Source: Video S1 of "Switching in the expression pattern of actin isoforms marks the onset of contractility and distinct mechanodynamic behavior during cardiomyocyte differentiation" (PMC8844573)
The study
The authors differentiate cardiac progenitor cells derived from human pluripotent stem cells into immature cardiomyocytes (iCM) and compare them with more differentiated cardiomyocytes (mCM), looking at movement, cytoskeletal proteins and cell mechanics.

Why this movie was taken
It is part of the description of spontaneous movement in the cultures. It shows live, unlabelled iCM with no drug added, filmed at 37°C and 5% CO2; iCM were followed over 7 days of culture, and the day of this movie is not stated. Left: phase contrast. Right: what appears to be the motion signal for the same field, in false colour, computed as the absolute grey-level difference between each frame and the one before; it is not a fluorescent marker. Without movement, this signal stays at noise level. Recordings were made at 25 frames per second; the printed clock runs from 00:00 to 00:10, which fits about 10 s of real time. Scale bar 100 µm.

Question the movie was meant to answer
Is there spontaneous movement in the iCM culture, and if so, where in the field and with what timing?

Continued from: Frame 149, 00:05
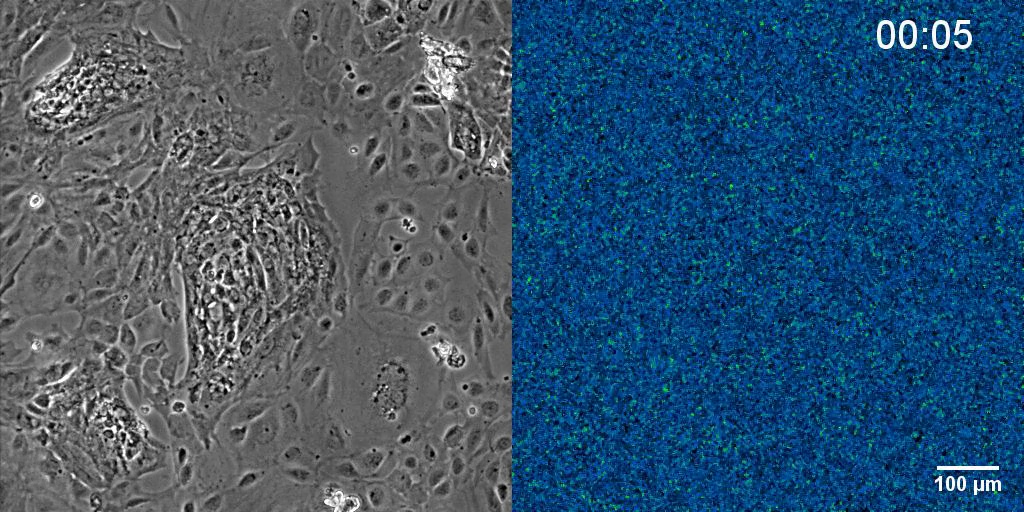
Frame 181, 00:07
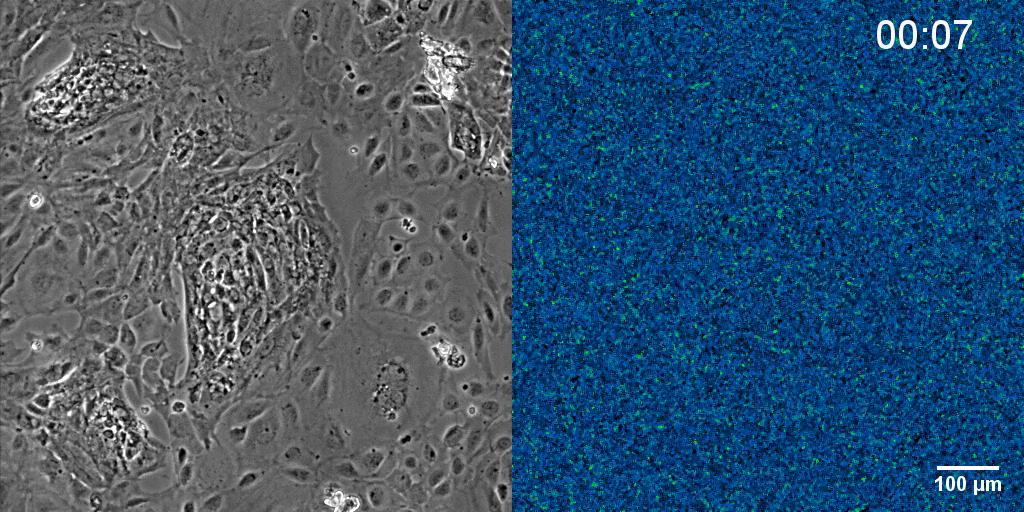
The culture stays at mechanical rest. All four contractile sites and the thin cells between them remain at noise level for a little over another second, making roughly two seconds of quiet since the second beat ended. That is close to the rest between the first two beats. A full beat takes over a second to pass through the four sites, so one is unlikely to have been missed.

No cluster fires alone during this pause, although four independent pacemakers would be free to do so. This adds modestly to the case for a shared drive. The long rest probably reflects slow pacemaker depolarisation, but voltage and calcium are not visible here.

The clock has only just reached 00:07, when I expected the lower cluster to fire, so its stillness does not yet contradict a regular rhythm. A start within the next few hundred milliseconds would support one; continued silence would point to irregular pacing.

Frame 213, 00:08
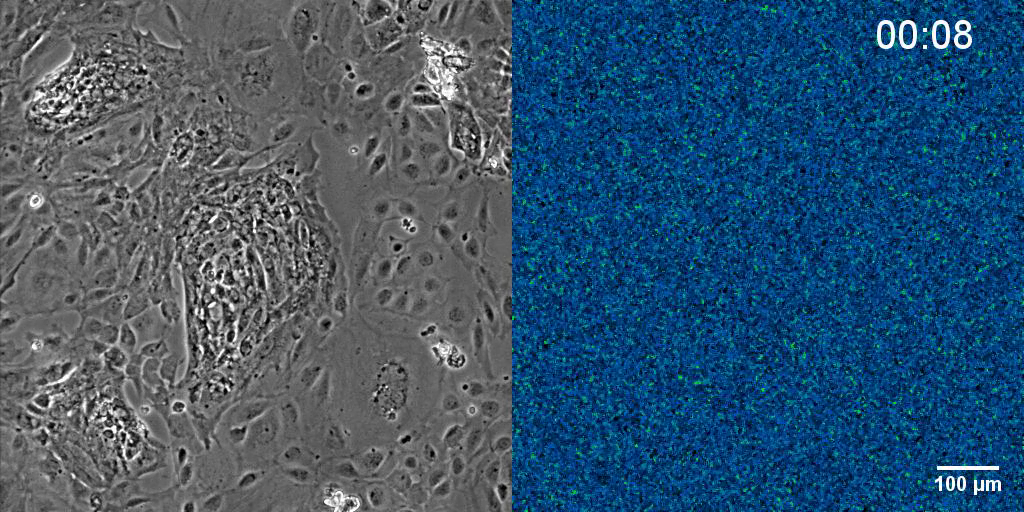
The third beat is overdue: all four contractile sites and the thin cells between them stay at mechanical rest, so pacing in this culture is not strictly regular. The lower cluster, which should have fired near clock 00:07 if it kept the first interval, is still at noise level more than a second later. The quiet since the second beat now exceeds three seconds, clearly longer than the previous rest. My expected timing rested on only one interval, and that rhythm has not held.

Failed conduction between clusters would silence only the followers, yet the leading lower cluster is silent too. The delay therefore probably lies in the pacemaker cells, or in excitation entering from outside the field. Slow, variable drift toward threshold is plausible in immature cells, but voltage and calcium are invisible here. Independent pacemakers would all have to run late together, which adds to the case for a shared drive.

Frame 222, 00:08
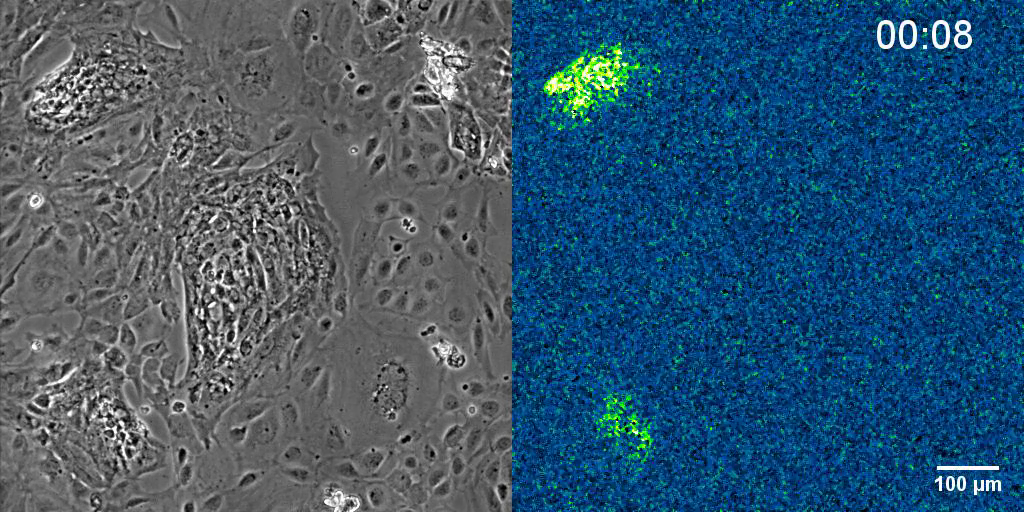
The third beat finally starts, and the order holds although the rhythm does not: the lower cluster contracts abruptly, then the upper cluster contracts across nearly its whole extent about 300 ms later. The rest before this beat was more than a second longer than the previous one, yet the delay between the clusters stays within the earlier range. Independent pacemakers with variable periods would be expected to drift apart, so this is the strongest support so far for a shared drive, probably with variable pacing upstream and slow conduction between clusters. Voltage and the route remain unseen.

The lower cluster moves fastest about 40 ms after starting, then slows sharply, probably near peak shortening. Its weak second movement begins before the upper cluster visibly stirs, so relaxation explains that onset better than a pull from the upper cluster.

The largest cluster and bottom clump remain still; if the sequence holds, they should follow in that order.

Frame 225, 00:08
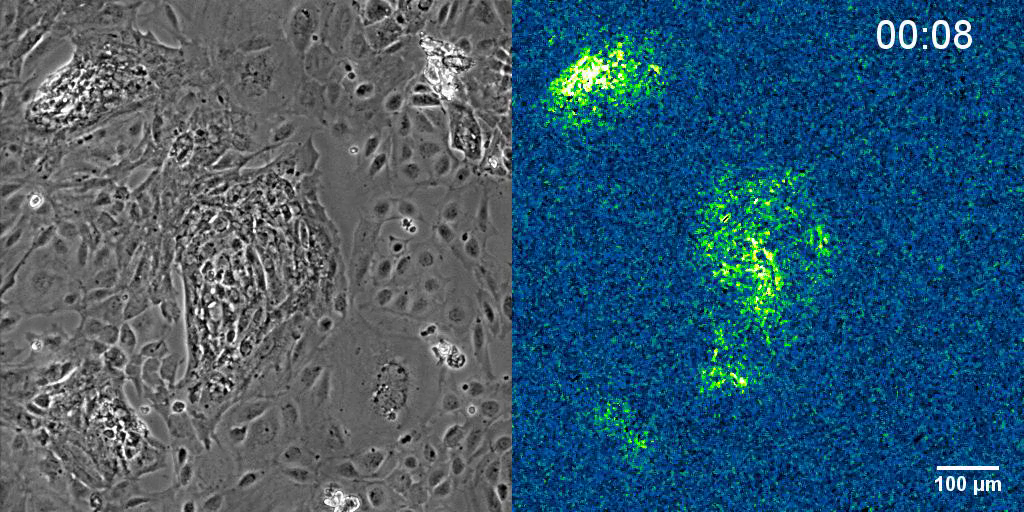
The largest cluster joins the third beat in its usual third place, so the irregular pause changed when the beat began but not how it passes between clusters. Its cells start for the third time in the small patch facing the upper cluster, with a faint stir in the centre. About 40 ms later the centre, lower tip and part of the far rim are moving. A fixed entry point for excitation, followed by fast spread through gap junctions, remains the best explanation, although a local pacemaker entrained by its neighbours could also start there.

The upper cluster shortens fastest over the first 80 ms and only then begins to slow. The largest cluster stays still for most of that time, and the cells between them show no clear motion. A direct pull should arrive almost at once and move those cells, so electrical conduction now seems likelier than the tug I had allowed.

The lower cluster's weakening residue fits continued relaxation. The bottom clump remains still; it should follow.

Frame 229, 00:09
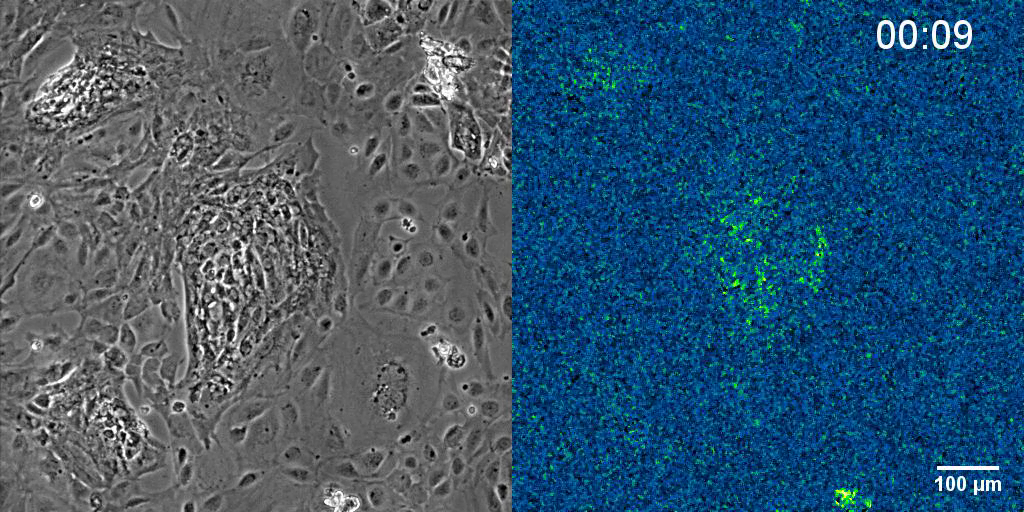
The bottom clump contracts in its usual fourth place, so all four sites have now kept their order through three beats despite the uneven rests. Its cells go from noise to clear motion within one frame, about 200 ms after the largest cluster first stirred, much as in the second beat. By then the lower tip of the largest cluster, the part nearest the clump, has almost finished shortening, so its pull is an unlikely trigger. Delayed electrical conduction fits better, although the route is invisible and cells outside the field could still drive or tug the clump.

The largest cluster shortens fastest about 40 ms into the interval, then slows over roughly 120 ms. Its lower tip again quiets first, while the centre and far rim keep moving weakly, so the internal sequence also survives the irregular pacing. The upper cluster slows to a faint residue, close to its peak shortening in phase contrast. The lower cluster's residue fades to noise as its cells return most of the way to their resting positions.

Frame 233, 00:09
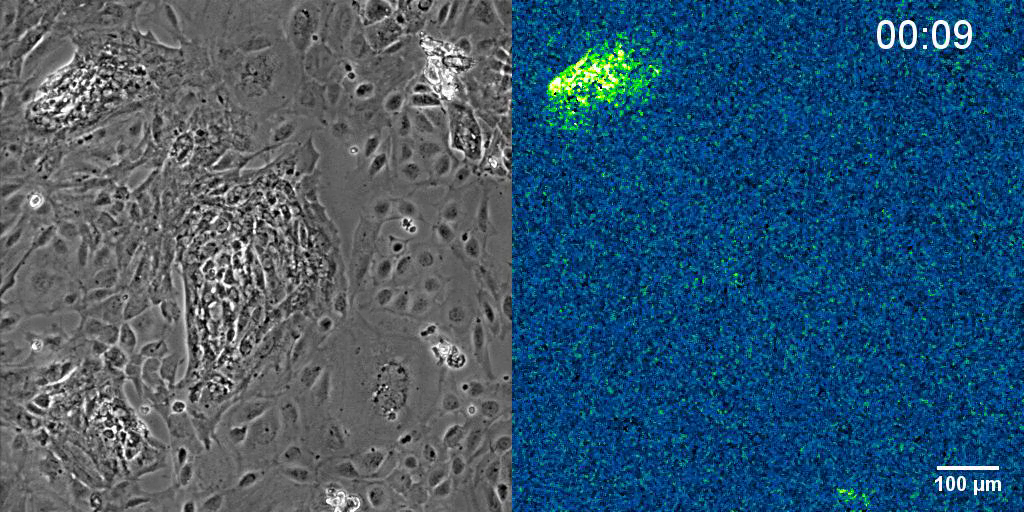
The upper cluster relaxes for the third time, most likely as calcium is removed, cross-bridges release and elastic recoil lengthens its cells. Motion climbs from a faint residue to nearly the whole cluster within about 40 ms and strengthens over the next 40-80 ms, again most at the outer end. Phase contrast shows the cells leaving peak shortening and moving back toward rest, which rules out a second contraction. As in the second beat, it begins just after the bottom clump contracts. Release comes about 360 ms after the cluster's own activation in all three beats, unchanged by the longer rest, as expected if the action potential and calcium transient set how long the cells stay contracted.

The bottom clump moves fastest about 40 ms into the interval, then wanes over roughly 120 ms as its cells draw together by about 3% in area, so it is contracting or being compressed and not merely dragged along. The largest cluster sinks to near noise, with at most a trace of motion near its centre, and stays drawn together in phase contrast; its relaxation should come next. The lower cluster stays quiet, its beat apparently over.

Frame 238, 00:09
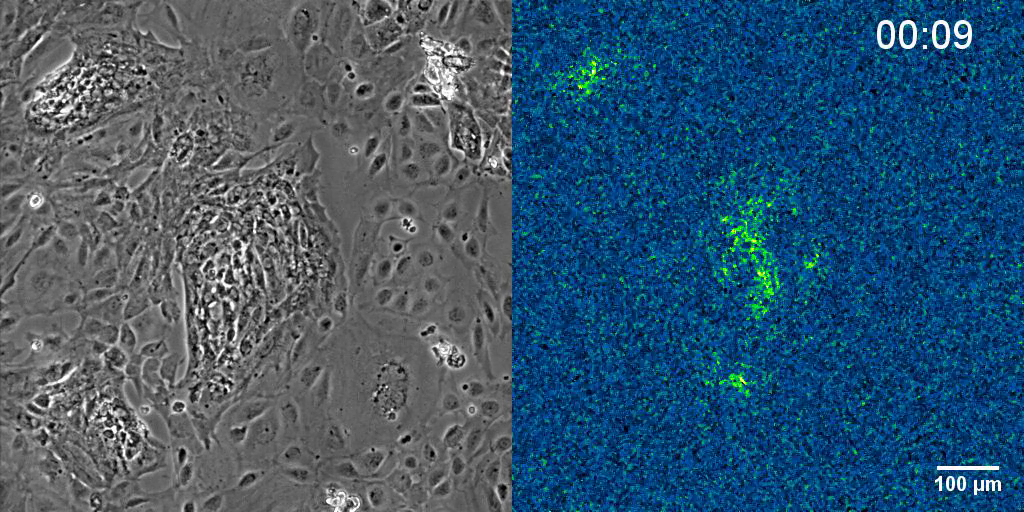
The largest cluster begins relaxing for the third time, so the long, irregular rest altered neither its release nor its place after the upper cluster. A faint patch in its centre stirs first. Over the next 80-120 ms motion builds through the upper central part and, separately, at the lower tip; the tip then weakens as the centre continues and a small part of the far rim starts. This gradual, patchy onset contrasts with the roughly 40 ms spread of shortening, and phase contrast shows the cells starting back toward rest, so this is relaxation and not a second excitation.

Shortening starts near the upper inner side, but release first shows in the centre, now for the third time. Local differences in calcium removal, or central cells yielding to neighbours still under tension, could explain this fixed pattern.

The upper cluster slows over about 160 ms to a residue near its middle as its recoil nears completion. The bottom clump falls to noise but stays drawn together, held near peak shortening.

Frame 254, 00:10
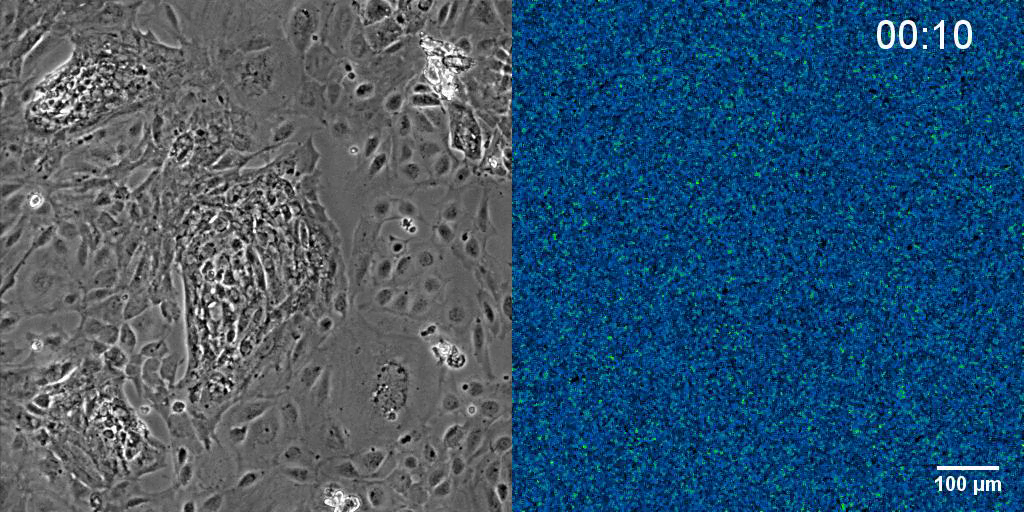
The third beat ends with relaxation in the same order as contraction: upper cluster, largest cluster, then bottom clump. The upper cluster is still within about 160 ms. The largest cluster's tip quiets first, while its centre and far rim keep yielding for another 200-250 ms before sinking to noise. Only then does the bottom clump move again, building within about 80 ms and fading over the next 160 ms, as its cells return toward rest. It had stayed shortened for nearly 700 ms, longer than any other site and longer than its own roughly 500 ms in the second beat. Its lag behind the largest cluster is therefore about twice as long in relaxation as in contraction. The upper and largest clusters hold their contractions for nearly constant times, but the clump's duration varies, perhaps because its action potential or calcium removal is less stable.

All sites are at rest at the end. The culture therefore beats without a drug in four separate sites, three times in about 10 s, irregularly paced but consistently ordered. Shared electrical drive remains my best explanation; its source and route stay unseen, and the thin cells never clearly moved.

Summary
Four groups of cells contract spontaneously within a largely still sheet, most likely because immature cardiomyocytes depolarise, release calcium and let myosin pull on actin. Beats start within clock 00:00, 00:03 and 00:08, about 3.6 and 4.8 s apart, each followed by rest. The order is always the same: lower cluster, upper cluster about 200-320 ms later, largest cluster about 80 ms after that, then the clump at the bottom edge after another 160-240 ms. Each site moves twice per beat. Phase contrast shows the cells drawing together by a few micrometres in the first movement and returning to their resting positions in the second, so the pair is shortening and relaxation, the latter probably as calcium is removed. At 00:04, for example, the upper cluster relaxes while the bottom clump contracts. Relaxation starts about 240 ms after contraction in the lower cluster, 360 ms in the upper, 440-480 ms in the largest, and 500-700 ms in the bottom clump. The largest cluster starts from the same small patch each time, and motion covers most of it within about 40 ms, so its cells are probably electrically coupled. Rest lasted a little over two seconds after the first beat and about three and a half after the second, yet the order held. I favour a shared, irregular pacemaker with slow conduction between sites; voltage, calcium and route were not visible.

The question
Yes, the iCM culture moves spontaneously without a drug, and the movie answers this clearly. Movement is confined to four sites: the lower, upper and largest clusters and the bottom-edge clump. Each beat, from first contraction to last relaxation, takes about 1.3-1.4 seconds. Frames at 00:04 and 00:08 show localised motion; the opening frame, the end of 00:01 and the last frame at 00:10 show noise-level rest. Timing is answered partly: the order repeats in three beats and the rests are unequal, but two intervals cannot define a rhythm. The movie does not show which cells are cardiomyocytes, what paces them, or whether thin cells move too weakly or slowly to detect.

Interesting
1. The sites keep their order despite unequal rests. The lower-to-upper delay varies between beats, while the upper-to-largest delay stays near 80 ms. This could mean slow conduction, roughly 1.5-3 mm/s between the lower and upper clusters if the path is direct, through weakly coupled cells. In rat cultures, fibroblasts can relay activation over up to 300 µm between cardiomyocyte strands (PMC10538996); the gap here is about 440 µm, so scattered excitable cells might be needed on the way. I am moderately sure of a shared drive, less sure of the route; pacing from outside the field is possible. Voltage imaging over a wider field, gap-junction block and cutting the sheet between clusters would test it.

2. The largest cluster starts contracting in a patch facing the upper cluster, but release first shows in its centre, closely followed by its lower tip. The patch could be an entry point or a local pacemaker, and calcium removal could vary between regions. I am fairly sure of the start site, unsure of the cause. Combined calcium and displacement imaging would separate these.

3. The bright clump and dense cells in the upper right never visibly move, so compactness does not predict beating. They may be non-cardiac, dead, or uncoupled. I am sure of the stillness, not the cause. Troponin and viability staining plus local electrical stimulation would distinguish these.

